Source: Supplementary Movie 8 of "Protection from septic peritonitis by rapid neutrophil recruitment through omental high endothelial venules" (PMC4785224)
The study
The authors expose the omentum, a fatty abdominal tissue containing immune cell clusters called milky spots, in living anaesthetised mice. They film neutrophils in its small vessels, including high endothelial venules (HEVs), during inflammation and block adhesion molecules one at a time with antibodies.

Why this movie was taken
It is the Mac-1 condition of the antibody series. A Ly6G-tdTomato mouse (neutrophil reporter) received a blocking antibody against Mac-1 (CD11b), an integrin on neutrophils; the milky spot was inflamed with TNFα. Neutrophils are shown in green, a blood tracer filling the vessels in blue; overlap looks cyan. HEVs have no colour of their own here. Each time point merges 10 consecutive images 200 ms apart, so a cell that moves during the merge is drawn as a streak or row of dots, and one that stays put as a single spot. The printed clock runs from 00:00 to 15:00 (apparently min:s). Scale bar 50 µm.

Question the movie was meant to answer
How do neutrophils behave inside the vessels of an inflamed milky spot when Mac-1 is blocked?

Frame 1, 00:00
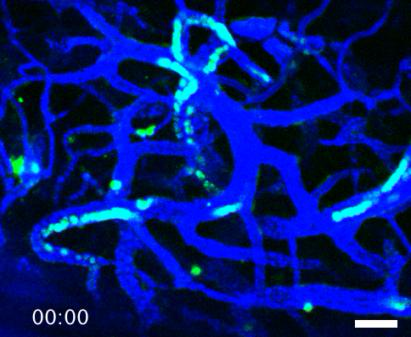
Neutrophils are already travelling through this TNFα-inflamed milky spot, and many appear slow enough to be rolling on the endothelium. The vessels form a branching network, with thin capillary-like segments joining wider, probably venular trunks; some of these may be HEVs, but nothing here identifies them. In inflamed venules generally, selectins capture neutrophils and support rolling. Chemokine signals then activate the β2 integrins LFA-1 and Mac-1, which bind endothelial ligands such as ICAM-1 to slow cells, arrest them and support crawling before exit. Blocking Mac-1 asks which of these steps depends on it here.

Many cells are moving: near-solid streaks lie within wide vessels, some along the wall, and rows of dots run through narrower ones. Since each merge spans about 2 s, a streak tens of micrometres long suggests a speed of tens of micrometres per second, which fits rolling, although several cells may overlap. In the hairpin vessel, dots are spaced out in one limb and fuse in the other, so cells travel at different speeds along it, but direction is unknown. A few compact spots at vessel walls are neutrophils stationary during the merge, so adhesion is not absent. Irregular cells without tracer overlap are probably extravascular. Only later frames can separate lasting arrest from a pause.

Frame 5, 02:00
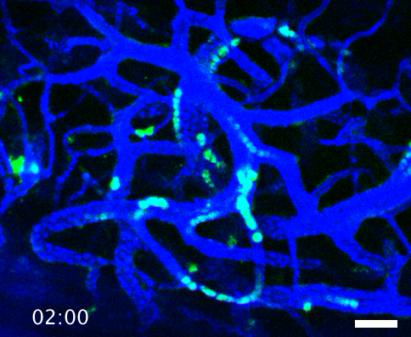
Neutrophils keep passing through this milky spot without visibly piling up. The hairpin vessel, crowded earlier, is nearly clear at 02:00, while streaks now run through the central trunk junction and rows of dots follow a lower, thinner vessel. Neutrophils still trace the narrow vessel beside the upper trunk, suggesting repeated use of that route. These cells were probably replaced rather than tracked from 00:00, since merges of about 2 s are too far apart to follow moving cells. If single cells made the streaks, they are travelling at tens of micrometres per second, consistent with selectin-supported rolling.

A small minority behave differently. Neutrophils at the left-hand branch and lower trunk walls remain in place for two minutes, so lasting adhesion does occur despite the antibody; incomplete blockade, another integrin or other ligands could explain it. The spot near the hairpin's opening also persists, but passing cells now blur it. The irregular, tracer-free cells barely move, supporting an extravascular position. Without an untreated comparison, we cannot say whether blocking Mac-1 reduced adhesion.

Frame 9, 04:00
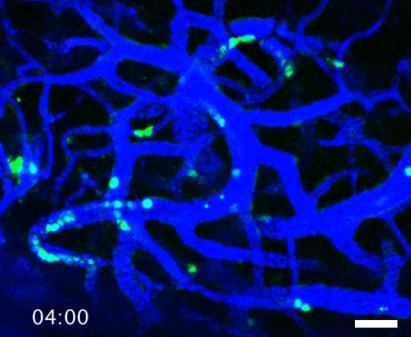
Neutrophils cross this milky spot in uneven bursts, with little lasting adhesion. The hairpin vessel, nearly clear at 02:00, refilled and still carries rows of neutrophils at 04:00, while the streaks in the central trunk have gone. The lull there is probably irregular delivery rather than a trend. Dots about 7-10 µm apart in the hairpin, if successive positions of one cell 200 ms apart, imply roughly 35-50 µm/s, so rolling remains the best reading, though slow flow could contribute in the narrowest segments.

The same few neutrophils hold on at the left-hand branch and lower trunk. The cell near the hairpin's opening is distinct again, so it too has probably remained for about four minutes while others passed, but it now lies several micrometres further along the vessel, as if creeping. These cells have bonds that withstand flow despite the antibody, possibly through LFA-1. A second neutrophil now lies beside the lower-trunk cell, but one merge cannot show whether it has arrested. The irregular tracer-free cells stay put, with no clear emigration.

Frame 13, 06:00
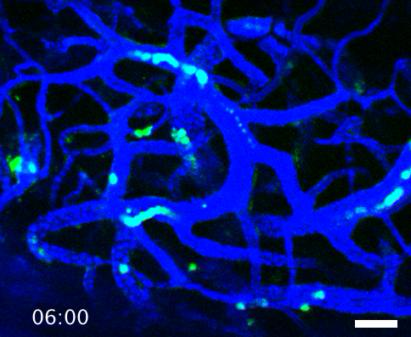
Neutrophils passed through in a brief surge and left few adherent cells behind. By 05:00 they were moving along several trunks and branches while the hairpin had largely emptied; by 06:00 traffic had thinned, although streaks still line the upper, central and right-hand trunks. If one cell drew the curved streak beyond the hairpin's opening, it covered about 60-65 µm in 2 s, near 30 µm/s, still consistent with rolling.

Even adhesion that lasts for minutes is reversible here. The neutrophil near the hairpin's opening, probably the one held there since the start, was still in place at 04:30 but had left by 05:00, when a streak ran just beyond its former position, perhaps its departure. The newcomer beside the lower-trunk cell left within 30 s. The lower-trunk cell held on, and the one on the branch wall above the hairpin crept about 4 µm while others rolled past, probably using LFA-1 or residual Mac-1.

Lack of tracer overlap alone does not prove extravascular position, since several such cells in the upper vessels soon disappeared; the immobile irregular cells remain better candidates. No emigration is visible.

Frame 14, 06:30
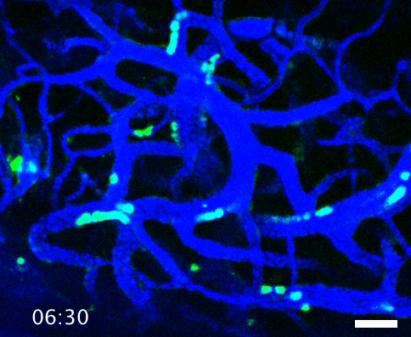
Neutrophils are still being swept through rather than accumulating: within 30 s, most moving cells have been replaced along different routes. The upper trunk has lost its long streak, while neutrophils now trace the short branch feeding into it from above, the mouth of the hairpin and the lower central trunk. If one cell made each streak, the one in the upper branch covered about 45-50 µm and the one at the hairpin about 65 µm in 2 s, or roughly 25-30 µm/s, again consistent with rolling, perhaps selectin-mediated.

The branch-wall neutrophil above the hairpin has not moved, and one at the lower trunk's edge also holds, so stable adhesion remains possible but rare. The compact neutrophil in the vessel below the hairpin's opening at 06:00 has gone, so its stop, if real, was brief. Three new spots along the lower trunk could be pausing cells or fast ones caught only once. The irregular, tracer-poor cells barely change, and no emigration is visible.

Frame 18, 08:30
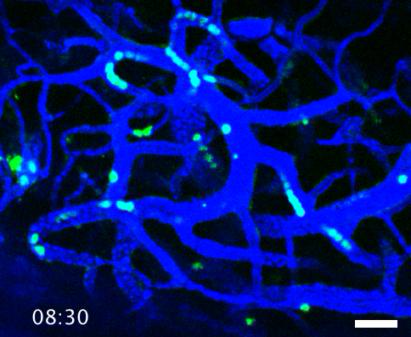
Neutrophils are still rolling through rather than stopping: traffic shifts between routes every 30 s, yet few cells accumulate. Several streaks bend closely around vessel forks, along the central trunk at 08:00 and around the tissue island in the upper trunk at 08:30. This suggests contact with the wall, although flow alone could steer cells around a fork. If single cells made them, the upper hook and the right-hand branch streak at 08:30 cover about 50-70 µm in 2 s, or 25-35 µm/s, the same pace as before. This probably selectin-mediated movement therefore continues under the Mac-1 antibody; whether its speed or frequency is normal cannot be told here.

The three spots in the lower trunk at 06:30 had gone by 08:00, so none arrested lastingly. The neutrophils on the branch wall and at the lower trunk's edge hold on, the first even as others crowd past at 07:00. A third, in the right-hand trunk, advances about 5 µm along the vessel in these two minutes, so it is probably adherent and creeping at 2 µm/min or a little more. Paired spots newly seen at the hairpin bend may be only pausing. No clear emigration is visible.

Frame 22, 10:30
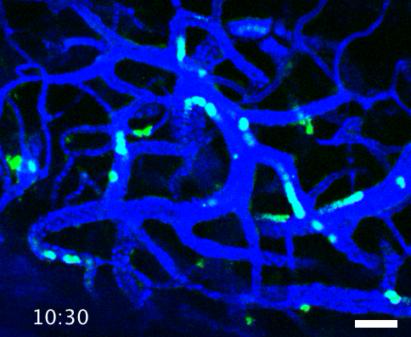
A fresh wave of neutrophils rolled through and cleared without leaving a build-up of adherent cells. They filled the hairpin and upper trunks at 09:00, the right-hand and lower trunks by 09:30 and the central trunk at 10:00, before traffic thinned. At 10:30 a streak follows almost the same track in the right-hand branch as at 08:30, although that branch was clear in between. Different cells therefore reused this route, perhaps steered by branch flow or wall selectins. If single cells made them, this streak and one in the right-hand trunk give about 20-30 µm/s, much as before.

The paired hairpin-bend spots had gone by 09:30, so they were not lastingly arrested. In the far-left cluster a neutrophil seen beside the stationary cells at 08:30 had gone by 09:00, so it was in transit or paused only briefly; its tracer-overlapping neighbour has not moved and is probably another adherent cell. The branch-wall and right-hand-trunk cells persist, the latter creeping about 4 µm, so some adhesion survives the antibody. The lower-edge cell also stays, but overlaps the tracer less than before, as if shifting outward at the wall. Neutrophil signal just outside the upper right branch brightens at 10:30, but one merge cannot establish emigration.

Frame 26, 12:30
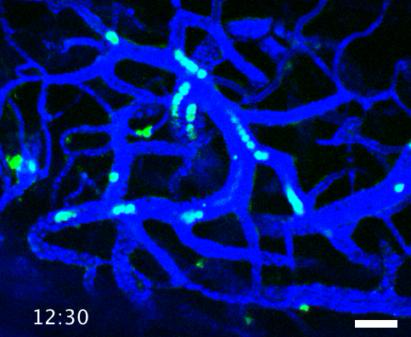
Neutrophils are still rolling through, and none that arrived in this interval visibly settled. Cells occupied the right-hand and lower trunks at 11:00 and 11:30, spread through the centre by 12:00, and by 12:30 the lower trunk had lost its moving cells. On the central-to-right-hand route, dots about 10-12 µm apart suggest roughly 50-60 µm/s if they are one cell in successive images, while a short streak further along suggests nearer 20 µm/s. Rolling speed therefore probably varies with local flow and the number of wall bonds.

The tracer-free signal outside the upper right branch at 10:30 became a row of dots by 11:00 and vanished by 11:30, so it was more likely fast-moving neutrophils in a poorly filled or out-of-focus vessel than emigration. Similar transient cells crossed the tissue left of the central trunk at 11:30-12:00.

The branch-wall neutrophil holds, and the right-hand-trunk one, intermittently hidden by traffic, lies about 7 µm further along at 12:30. Their adhesion and slow creeping tolerate the antibody, possibly through LFA-1. The lower-edge cell stays put, but its tracer overlap is now no more than that of the wall on either side; it may sit at or just outside the wall.

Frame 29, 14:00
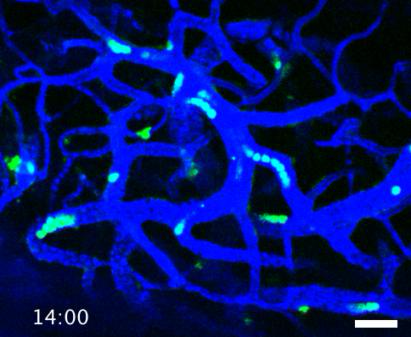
Neutrophils are still rolling through in waves, and none that arrived in this interval visibly settled. They spread along the lower central trunk at 13:00, shifted to the hairpin and the upper loop by 13:30, and by 14:00 again traced the central-to-right-hand route. There, dots about 11-12 µm apart close up to 8-9 µm further along. If one cell made them, its speed changed from about 55-60 to about 45 µm/s within a single vessel, as changing flow or more selectin bonds could cause.

Contacts are brief: the cells beside the right-hand-trunk neutrophil and the lower-edge cell at 13:00 were gone by 13:30. The branch-wall neutrophil holds, and the right-hand one has shifted only about 3 µm. The lower-edge cell has not slid along the vessel, yet it overlaps the tracer even less than at 12:30. It is probably passing to or lying on the outer side of the wall, a possible slow exit, although a small focus change could add to this. Tracer-poor signal left of the central trunk changes position every 30 s, probably neutrophils passing through a dim capillary, though one migrating cell is possible. No other sign of emigration is visible.

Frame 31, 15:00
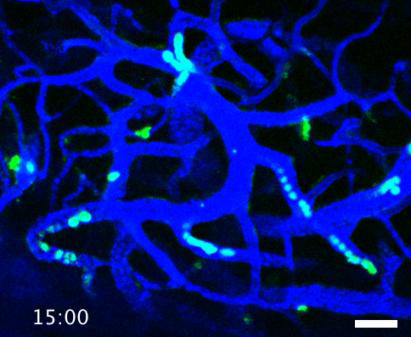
Neutrophils still roll through in waves, and the movie ends without a build-up of adherent cells. Traffic thinned at 14:30, to the lowest level seen so far, then returned by 15:00 to the upper loop, hairpin, lower central trunk and right-hand vessels. If one cell made each row, neutrophils moved at about 40-60 µm/s in the right-hand branches; dots crowd together near the junction, probably where a cell slowed as the vessel widened.

A rounded cell in the lower central trunk at 14:30 had gone by 15:00, so it paused at most. One in the hairpin's upper limb kept its place for those 30 s, too briefly to prove arrest. New tracer-free signal beside the right-hand branch extends about 25 µm in one merge, suggesting transit through an unfilled vessel rather than slow emigration.

The branch-wall and right-hand-trunk neutrophils still hold, and the lower-edge cell remains at the wall with little tracer over it. Rolling and rare adhesion therefore persist under the Mac-1 antibody, the adhesion possibly through LFA-1; this movie alone cannot show how much adhesion was lost.

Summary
Neutrophils travel through an inflamed milky spot by gripping vessel walls transiently, and a few hold on for minutes. In other inflamed venules, selectin bonds support rolling, LFA-1 gives firm adhesion and Mac-1 supports crawling along ICAM-1 (PMC3603207). Here Mac-1 was antibody-blocked, and the vessels already carried slow neutrophils at 00:00. Traffic came in waves: it thinned in places at 02:00 and 04:00, surged at 05:00, filled successive vessels from 09:00 to 10:00, and returned by 15:00. Across the waves, moving signal fell by about a third, only partly explained by slight dimming of the label. If each streak or dot row is one cell, most moved at about 20-60 µm/s, which fits rolling, although slow flow is possible in narrow segments. Newcomers paused and left, and a cell near the hairpin's opening probably held for over four minutes before going by 05:00. A branch-wall neutrophil held on throughout, and one in the right-hand trunk remained from about 04:00 to the end. Adherent cells did not build up. No emigration was proved, but a cell at the lower trunk's edge gradually lost its tracer overlap and may have moved outward.

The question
With Mac-1 blocked, neutrophils still interacted with the vessel walls, mostly by probable rolling, while few stayed attached. Streaks and closely spaced dots at 00:00, 08:30, 12:30 and 15:00 show the slow movement. The branch-wall cell, present in all these frames, shows that lasting adhesion is possible, perhaps through LFA-1, residual Mac-1 or another integrin. Companion recordings without Mac-1 blockade look different. Where E-selectin was blocked instead, about 40 neutrophil spots were stationary in the vessels over any minute, against about 4-11 here, and some 60% rather than 20% of the neutrophil signal stayed in place. HEVs in a TNFα-treated mouse with no integrin antibody were crowded with neutrophils. This supports weaker adhesion under Mac-1 blockade, as in cremaster venules, where anti-Mac-1 reduced adhesion and transmigration (PMC4007766). The evidence is not decisive: these are single recordings from different animals and vessels, no matched control-antibody movie is available, merges 30 s apart prevent tracking of moving cells, and HEVs are unmarked here.

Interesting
First, adherent neutrophils creep. After allowing for tissue drift, the branch-wall cell shifts about 10 µm along its wall by 08:30, then almost stops, and the right-hand-trunk cell moves about 20 µm between 05:00 and 14:00, near 2 µm/min. Neutrophils in cremaster venules crawled at about 10 µm/min, and at 7 µm/min after anti-Mac-1 (PMC4007766). Residual crawling here may use LFA-1; tracking with LFA-1 also blocked would test this.

Second, the lower-edge cell may be leaving. It stays at one point for 15 minutes while its tracer overlap falls below that of the wall beside it; the branch-wall cell shows no such loss. A small focus change could contribute, so confidence is low to moderate. A z-stack with labelled endothelial junctions would decide.

Third, neutrophils repeatedly use the same tracks, notably the right-hand branch at 08:30, 12:30 and 15:00. Reuse is clear, but its cause is not. Mapping flow and selectin ligands, then blocking L-selectin, could separate flow steering from sticky endothelium.

Fourth, tiny neutrophil-reporter spots, smaller than whole cells, persist on the trunk walls. One is present from 00:00 to 15:00; another appears by 07:30, lodges in the central trunk by 08:30 and shifts again by 15:00. They could be membrane fragments left by rolling cells, or parts of cells out of focus. I have low confidence; high-resolution z-stacks with membrane and nuclear labels would decide.

